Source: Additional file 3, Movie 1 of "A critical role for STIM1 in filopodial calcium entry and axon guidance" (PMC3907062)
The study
The authors culture spinal neurons from Xenopus embryos and test whether store-operated calcium entry, the ER calcium sensor STIM1 and the channel TRPC1 have a role in growth cone calcium signals and axon guidance.

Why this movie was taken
It appears to be the control (no STIM1 or TRPC1 manipulation) for the store-depletion experiment. One growth cone with its filopodia expresses Lck-GCaMP3, a membrane-tethered calcium indicator used to monitor calcium influx through the plasma membrane. Internal stores are depleted in calcium-free medium with CPA, an ER calcium pump inhibitor, then external calcium is added back; the printed label "2 mM Ca2+" appears to mark this. Pseudocolour: black lowest, white highest calcium. Single panel, wide-field fluorescence, 60X objective. Images were captured every 200 ms over about 7 min; the printed clock runs from 0.0 to 418.6 s, so the file probably shows only some of the captured frames. No scale bar is visible in the frames supplied.

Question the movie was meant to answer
Does the calcium signal in the growth cone and its filopodia change during this protocol, and if so, when and where?

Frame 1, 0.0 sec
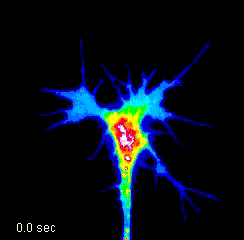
This is the growth cone of a *Xenopus* spinal neuron, the motile tip that steers the axon. The axon shaft widens into a thick central domain, where organelles, including ER, normally collect. Beyond it, thin lamellar lobes spread to either side and extend long, partly branched filopodia that sample the surroundings. In many cells, emptying the ER makes STIM1 cluster and move to ER–plasma membrane contacts, where it opens channels such as Orai and, in some cells, TRPC1. Calcium then enters, and the SERCA pump refills the store. Here CPA blocks that pump, so the ER leaks empty and cannot refill; returning external calcium should reveal any store-operated entry.

The growth cone is probably in calcium-free medium, with little entry possible, since the "2 mM Ca2+" label has not appeared; the frame cannot show how empty its stores are. Lck-GCaMP3 signal is strongest in the central domain, intermediate in the proximal axon, low in the lobes and faintest in the filopodia. This gradient need not mean high central calcium: a single-wavelength indicator also reports cell thickness and probe amount, and the bright central patches and axonal spots may be probe on internal membranes or vesicles. The useful baseline is therefore each region's own starting level, especially in the dim filopodia.

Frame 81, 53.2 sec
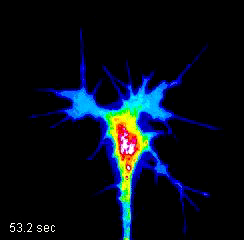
The growth cone still shows no sign of calcium entry: lobes and filopodia stay close to their starting Lck-GCaMP3 levels, and the "2 mM Ca2+" label has not appeared. If stores are leaking under CPA, the release is too slow or too small to register here, or it finished before recording began; the movie cannot separate these.

The growth cone is nonetheless motile. Several filopodia lengthen, including the forward-pointing one on the left lobe, while one branch of the long side process shortens. This probably reflects actin assembly at the tips outpacing or falling behind retrograde flow. The slight brightening at that shortened tip could be membrane bunching as easily as calcium.

The bright central mass shifts gradually toward the axon, and the two spots behind it move the same way, keeping their spacing. That favours the earlier reading of probe on internal membranes, carried rearward, over local calcium transients. Central changes therefore partly track membrane movement.

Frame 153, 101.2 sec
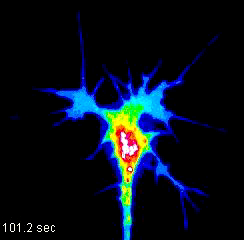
The growth cone keeps exploring without a general calcium rise: lobes and most filopodia stay near their starting Lck-GCaMP3 levels, and the "2 mM Ca2+" label is still absent. The central domain does change. Its brightest core fills in gradually, mostly by about 85 s, and moderate signal creeps forward through the neck into the base of the right lobe. Rearward membrane drift alone would not explain this forward spread. A slow ER leak under CPA could, but so could organelles or cytoplasm thickening that lobe base. The slow, local rise does not separate them, and it does not look like a wave or burst of entry.

Filopodia continue to lengthen, notably the forward one on the left lobe, which advances mainly after 69 s, and the far-reaching one on the right lobe. The lower left process also reaches outward, but its shaft fades until only an isolated tip patch remains. It has probably become thin or lifted out of focus, so that fading need not mean less calcium.

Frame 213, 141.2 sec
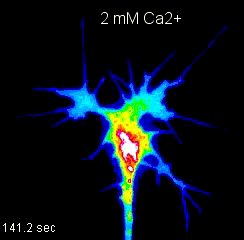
External calcium has probably just been restored, since the "2 mM Ca2+" label appears at 136.0 s, but the growth cone has not yet shown an abrupt influx. Lck-GCaMP3 signal rises only slightly in the lobes, more on the right, and the central core fills in further. Both changes build gradually before the label, so re-added calcium is unlikely to have started them. Slow store leak or thickening cytoplasm remain possible. Filopodia stay near baseline; if store-operated channels are open, their signal has not reached a detectable level, and solution exchange may be incomplete. From about 138.6 s the whole cell begins to slip slightly sideways as one piece, which suggests that fluid is disturbing it rather than that it is crawling.

The lower left process is again visible as a continuous thin shaft by about 128 s, which supports the view that its earlier fading was a loss of detection rather than a calcium drop. Filopodial exploration continues: two on the right lobe lengthen while the left lobe's forward filopodium shortens slightly. This sets the reference for judging any influx.

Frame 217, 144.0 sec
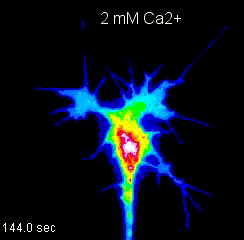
The growth cone still shows no calcium influx after the "2 mM Ca2+" label. Lck-GCaMP3 signal instead dips almost everywhere at once, between 142.6 and 144.0 s: the central core shrinks, and the axonal spots and both lobes weaken slightly. Restored external calcium should not lower cytosolic calcium across the whole cell, and faint haze spreads between the lobes as the peaks fall, so a small focus shift, probably from adding solution, is the likelier cause. A real brief calcium fall cannot be excluded.

The filopodia fit this reading. The left lobe's forward filopodium loses its middle while its tip patch stays put, so it has not retracted. The outer ends of a left side filopodium and one on the right lobe also vanish within a single step, faster than actin-driven withdrawal usually goes. Store-operated channels may be open, but any entry is still below detection, so this dimmed state is a poor baseline for influx.

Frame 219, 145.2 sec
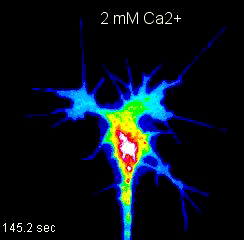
The growth cone recovers from the sudden dip, but this is not yet convincing calcium entry. Within 1.2 s the central core brightens and widens again and the nearest axonal spot strengthens, while both lobes, which are thin and have much membrane for their volume, barely change. Influx across the plasma membrane would be expected to show there too.

The filopodia support the focus explanation. The left lobe's forward filopodium is again continuous from base to tip, and the missing outer ends of the left side filopodium and the right lobe's filopodium reappear at full length. Actin assembly could hardly rebuild such long stretches in about a second, so these processes had dimmed, not retracted. Axon, lobes and filopodia also shift sideways together by a small amount, which suggests mechanical disturbance, probably from solution exchange, rather than motility. A small early calcium rise could be hidden within this recovery; a sustained increase in lobes and filopodia would be the clearer test.

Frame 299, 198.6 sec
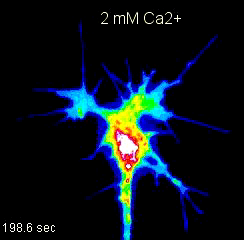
The growth cone brightens slowly, without a burst, and this need not be calcium entry. Lck-GCaMP3 signal changes little until about 160 s. It then builds in the right lobe's base and the central core together, while the left lobe brightens slightly later. Small patches also strengthen on that lobe's rear edge and midway along the lower right process. Slow store-operated entry could produce this, but the core and the right lobe's base were already brightening before the label. In the study's companion growth cone with STIM1 blocked, the core also brightens slowly, before and after calcium returns. Accumulating probe, organelles or thickening cytoplasm are therefore serious alternatives, and the persistent patches could be membrane or vesicles rather than calcium microdomains.

The filopodia show no clear general rise, which weakens the case for strong entry there. A dim patch on the longest right filopodium slides steadily toward its base, as expected for membrane carried by retrograde actin flow. The filopodia keep remodelling: one on the right lobe bends across its neighbour at about 154 s, then shortens to a forked stub; the longest one shortens modestly, while the left lobe's lower side filopodium extends. No uniform motile response is evident.

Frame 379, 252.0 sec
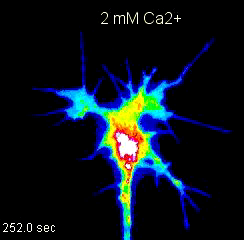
The growth cone nearly levels off, still without a burst, about 115 s after the label appeared. Lck-GCaMP3 rises slightly until about 225 s, mainly in the base of the lower right process and in the right lobe, then changes little. A patch further along the lower right process strengthens gradually throughout. The left lobe's rear patch spreads inward without becoming brighter overall, and the axon stays steady. Weak store-operated entry could do this, with CPA preventing SERCA from clearing the calcium into the ER, but membrane or organelles moving into these sites fit equally well.

Filopodia still show no general rise. The patch on the longest one keeps sliding toward the base, and a second appears nearer the tip from about 223 s and follows it the same way. Such steady basal travel fits membrane carried by retrograde actin flow rather than a local calcium signal. The left lobe's forward filopodium withdraws by about 205 s, and the thin end of its lower side filopodium drops in and out of detection. From about 230 s most filopodia hold their lengths, so exploration has slowed, but this cannot be tied to calcium.

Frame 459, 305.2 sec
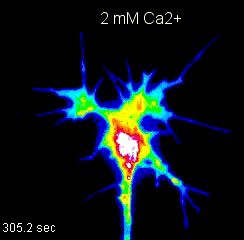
The growth cone now shows its first convincing local calcium signals, about 120 s after the label. The left lobe's forward filopodium starts to brighten midway along its shaft at 257.2 s, flashes along most of its length at 258.6 s and has largely faded by 268 s, while neighbouring filopodia stay near baseline. Its tip stays in place, so neither focus nor remodelling explains this easily; brief calcium entry through this filopodium's own membrane fits better. Store-operated channels could carry it, but an undepleted growth cone in a companion movie also shows filopodial flashes. The patch left mid-shaft may be membrane.

The left lobe has its own transient, rising from about 269 s to a peak at 274.6 s, then falling to a level slightly above its start by 285 s. It peaks 16 s after the filopodium, whose base hardly brightened, so entry through the lobe's membrane fits better than spread from the filopodium. The lobe's forward-most side filopodium then flashes weakly near 278 s and again near 295 s. The right lobe, central core and right-side filopodia change little, so entry is local, brief and repeated on one side of the growth cone.

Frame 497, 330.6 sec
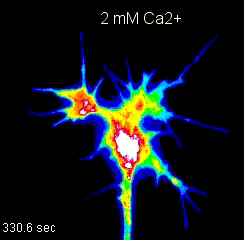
The growth cone now shows its strongest calcium rise so far, centred on the left lobe about 190 s after the label. Lck-GCaMP3 climbs slowly there until 317.2 s, jumps by 322.6 s, then stays high and climbs a little further by 330.6 s. The lobe's outline barely changes, and the right lobe and core brighten only slightly, so thickening or a focus shift is unlikely. Calcium entry through this lobe's membrane fits best. Store-operated channels could carry it with SERCA blocked, but other channels or a spontaneous transient remain possible.

The left lobe's filopodia brighten too, the inner one along its whole length and the forward one mainly along its lower shaft, while right-lobe filopodia stay near baseline. No filopodium clearly leads, so calcium may spread from the lobe into them or enter both together. The neck toward the centre brightens less than the lobe, arguing against a central source. At 322.6 s the most distant visible stretch of axon also brightens abruptly and then partly fades, while the stretch joining it to the core barely changes. Calcium therefore probably enters the axon separately, or arrives there from nearer the cell body. The brightest lobe spots arise at the old rear patch, where abundant probe may exaggerate them.

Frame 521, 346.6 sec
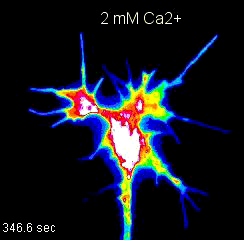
The growth cone now moves from a left-lobe signal to a much wider calcium rise, about 205 s after the label. The left lobe first gives a small pulse, peaking at about 333 s and easing by 338.6 s, with slight echoes in the core and right lobe. Lck-GCaMP3 then climbs by 344.0 s and further by 346.6 s in the neck, central core, both lobes and, more weakly, the proximal axon. The outline holds and some processes stay dim, so a focus change or thickening fits poorly. Calcium entry across much of the membrane fits better, consistent with store-operated channels, though voltage-gated channels or a spontaneous transient could contribute. The core is at the top of the display scale, so its peak cannot be judged.

The longest right filopodium brightens first in its outer half, at 344.0 s, and along its whole shaft by 346.6 s. Calcium spreading out from the lobe would do the reverse, so this filopodium probably has its own entry. Left-lobe filopodia brighten too, but those between the lobes and the lower right branches change little. Filopodia therefore probably differ in channel activity, or their thin signal hides smaller rises. Their lengths barely change, so no motile response is evident yet.

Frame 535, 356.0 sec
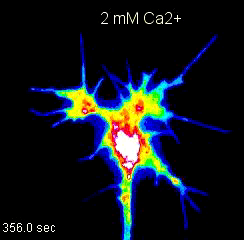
The growth cone is now clearing its wide calcium rise. Lck-GCaMP3 holds near its plateau until about 349.2 s, drops sharply by 352.0 s, falls further by 354.6 s, then slows. The left lobe and neck lose most, the right lobe and longest right filopodium dim too, and the core's saturated area shrinks. The outline and filopodial lengths hold, and the thin process beside the axon becomes clearer, so focus loss is unlikely.

Net entry has probably fallen below removal, through channel closure or calcium-dependent inactivation. With SERCA blocked, plasma-membrane calcium pumps, sodium–calcium exchange and mitochondria would do the clearing; if CPA has been washed out, refilling stores could help. The movie cannot tell these apart. The left lobe has been raised for only about 30 s, so this is a transient rather than maintained entry. Slow spontaneous waves of similar length are described in growth cones, including those of Xenopus spinal neurons (PMC4061854), so spontaneous entry stays plausible. The left lobe's rear spot and lower right patch outlast the fall, supporting locally abundant probe there.

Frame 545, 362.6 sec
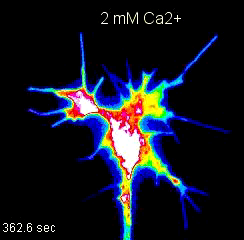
The growth cone starts a second wide calcium rise before clearing the first, about 220 s after the label, so the last fall was a pause, not the end of the response. Lck-GCaMP3 first strengthens in the left lobe, around its rear patch, by 357.2 s. By 360.0 s it has jumped across that lobe, the neck and the core, and it keeps climbing until much of the left lobe is at the top of the display scale. The right lobe rises less. The axon stays level until 361.2 s; then, at 362.6 s, a small side bulge some way behind the growth cone brightens abruptly, more than the axon on either side of it. Calcium thus probably enters at a separate site in the axon, about 5 s after the left lobe begins.

The longest right filopodium brightens first in its outer half, at 358.6 s, and along its whole shaft by 360.0 s, although its nearby lobe edge stays moderate, again suggesting its own entry. Left-lobe filopodia rise with their lobe. Other right-side filopodia remain dim, and lengths hold.

The entry pathway evidently recovers within seconds. Repeated release is less likely if CPA has emptied the ER; store-operated channels or bursts of voltage-gated entry could both produce this.

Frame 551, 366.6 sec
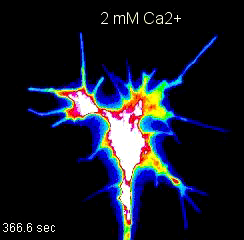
The neuron's second calcium rise now fills the visible axon, while the left lobe, where it began, has levelled off near the top of the scale. Lck-GCaMP3 spreads from the axon's side bulge in both directions: away from the growth cone by 364.0 s, and toward it, where the short stretch joining the core brightens last, by 366.6 s. The core's saturated area also spreads back to meet it and forward into the right lobe's base.

Diffusion down the shaft from the core would brighten the joining stretch first, so this order argues against it. Abundant probe at the bulge does not explain it either, because the dimmer axon beyond also brightens earlier, relative to its own starting level, than the stretch next to the core. Entry through the axon's own membrane, by store-operated or voltage-gated channels, fits best, though spread along internal membranes cannot be excluded. A single depolarisation opening channels everywhere together fits the staggered timing less well.

Left-lobe filopodia and the longest right filopodium stay raised without clearly climbing, the other right-side ones remain dim, and lengths hold. The response has thus grown from two centres, with no visible motile consequence.

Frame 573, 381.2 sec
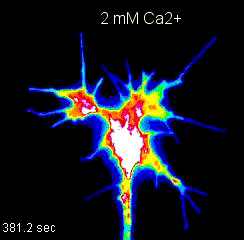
The growth cone holds its second calcium rise for several seconds, then clears it. The core, the right lobe and its base, and the base of the lower right process still strengthen until about 373 s, after the left lobe has levelled off. Lck-GCaMP3 then falls by 376.0 s in the left lobe, neck and axon, and continues falling to 381.2 s. Entry has probably dropped below removal again, so the response looks pulsed rather than steady. Open store-operated channels need not produce such pulses alone; calcium-dependent inactivation or intermittent voltage-gated entry could shape them.

The longest right filopodium dims from about 370 s, outer half first, before the core falls, and its length holds. Its entry probably stopped earlier, or its large membrane area for its volume speeds extrusion.

The axon clears along its whole visible length within about 10 s, too evenly for calcium simply draining toward one end, so removal probably acts locally across its membrane. The bulge where its rise started stays bright longest, either because some entry continues there or because internal membranes hold calcium or probe. The core remains partly saturated, hiding its true decline.

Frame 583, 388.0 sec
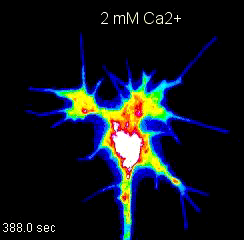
The growth cone keeps clearing its second calcium rise, with no new wide burst. Lck-GCaMP3 falls step by step in the left lobe and neck, and the core's saturated area shrinks, especially at its front edge and its junction with the axon. The left lobe's forward and side filopodia dim while their tips stay nearly in place, so calcium is falling there without withdrawal. Only the base of the thin side filopodium on the axon begins to brighten, at 388.0 s.

This decline has now lasted about 15 s, longer than the abrupt first fall. The calcium load may be larger, or channels that remain partly open may be opposing plasma-membrane pumps and sodium–calcium exchange. The thin left lobe, with much membrane for its volume, would be expected to clear faster than the thick core, although saturation hides the core's true rate.

Signal outlasts the fall at the left lobe's rear spot, a patch in the right lobe's base and the lower right patch, again suggesting concentrated probe rather than continuing local entry. The outer right lobe and its filopodia change little, as expected where the rise was weak.

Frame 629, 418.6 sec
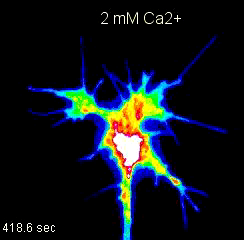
The growth cone spends the last 30 s clearing calcium slowly, with no third wide rise, but single filopodia still flash. The thin side filopodium on the axon brightens from its base outward between 388.0 and 390.6 s and fades within a few seconds, while the axon beside it stays steady. The tip of one lower right branch brightens briefly and more weakly at 400 to 405 s. Both look like local entry through filopodial membrane, so filopodia can signal without their parent lobe or axon.

Elsewhere Lck-GCaMP3 keeps draining from the left lobe until the end, whereas the core's saturated area shrinks slightly by about 402 s and then changes little. The right lobe and proximal axon dim only slightly. Falling entry and continued extrusion by plasma-membrane pumps and sodium–calcium exchange would explain this. The left lobe's forward filopodium fades along its length and its thin end becomes patchy, so its apparent shortening may be lost detection. Most other filopodia hold their length.

Across the movie, restored calcium was followed by a long delay, brief local transients in filopodia and the left lobe, then two wide pulses strongest in the left lobe, neck and core. Store-operated entry fits, but the delay and pulsing leave spontaneous or voltage-gated entry possible. Separating them would require recordings without store depletion or with STIM1 or TRPC1 disrupted.

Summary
The growth cone of a *Xenopus* spinal neuron samples its surroundings with filopodia, and calcium entering it can influence its motility. CPA blocks SERCA, so ER stores leak empty; in many cells STIM1 then opens plasma-membrane channels, and restored external calcium can enter.

Before the "2 mM Ca2+" label (136.0 s), Lck-GCaMP3 rose only slowly, in the core and right lobe base, while filopodia remodelled. The cell slipped sideways from 138.6 s and dipped at 144.0 s, probably a mechanical and focus disturbance. Signal then crept upward from about 160 s and nearly levelled off by 225 s. The left lobe's forward filopodium flashed at 258.6 s, the lobe itself peaked at 274.6 s, and a side filopodium flashed near 278 and 295 s. That lobe jumped by 322.6 s, and the rise spread through the growth cone by 346.6 s, then fell from 352.0 s. A second rise began in the left lobe by 357.2 s, started separately in the axon at 362.6 s and cleared from about 375 s. A filopodium on the axon flashed at 389 s. Both lobes ended above their starting levels. Plasma-membrane extrusion probably did much of the clearing. Filopodia showed no clear motile response to the large rises; most had already stopped changing length by about 230 s.

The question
Yes: Lck-GCaMP3 signal rises in the growth cone and some filopodia after calcium is restored, but unevenly and after a long delay. The 0.0 and 144.0 s frames show low lobes and filopodia, although 144.0 s is dimmed; 258.6 s shows the first filopodial flash, 274.6 s the first lobe transient, 346.6 s the first wide rise, and 362.6–366.6 s the second. Left-lobe filopodia and the longest right one respond most, while several others stay dim. By 418.6 s the signal has partly cleared.

The slow creep is weak evidence of entry, because the core also brightens slowly in the study's companion growth cone with STIM1 blocked, which shows no wide pulse. The abrupt signals are the evidence. An undepleted growth cone in another companion movie also has filopodial flashes and a local lobe rise, so such events do not by themselves prove store-operated entry. Each comparison is one cell.

The movie answers whether, when and where clearly for the lobes, but only partly for thin filopodia and the saturated core. It does not identify the channel: store-operated entry fits, but spontaneous or voltage-gated entry remains possible.

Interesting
1. The growth cone responds in pulses rather than with a steady rise. Two wide rises start within about half a minute, so calcium-dependent inactivation or intermittent entry may shape them. Slow spontaneous growth cone waves of 21–203 s, described as independent of depolarisation, are known (PMC4061854). Confidence in the pulses is high, in their cause low. Voltage imaging with calcium-channel blockers, with and without CPA, would test this.

2. Entry has several starting places. The left lobe leads the second rise by about 5 s, then a side bulge on the axon brightens and signal spreads from it both ways, reaching the stretch beside the core last. This could reflect local channel clustering or adhesion. Confidence is high for the order here, low for the cause. Imaging STIM1 and TRPC1 alongside calcium, repeated across cells with a calcium-insensitive membrane marker, would test it.

3. Filopodia can signal on their own. The longest right one brightens outer half first at 344.0 and 358.6 s and begins dimming before the core, and others flash while their parent lobe or axon stays steady. In sensory growth cones STIM1 and TRPC1 lie along filopodia (PMC2734570), so local store-operated entry is plausible. Confidence is high for the local signals and low for the channel. Ratiometric imaging with local calcium delivery to single filopodia would test this.

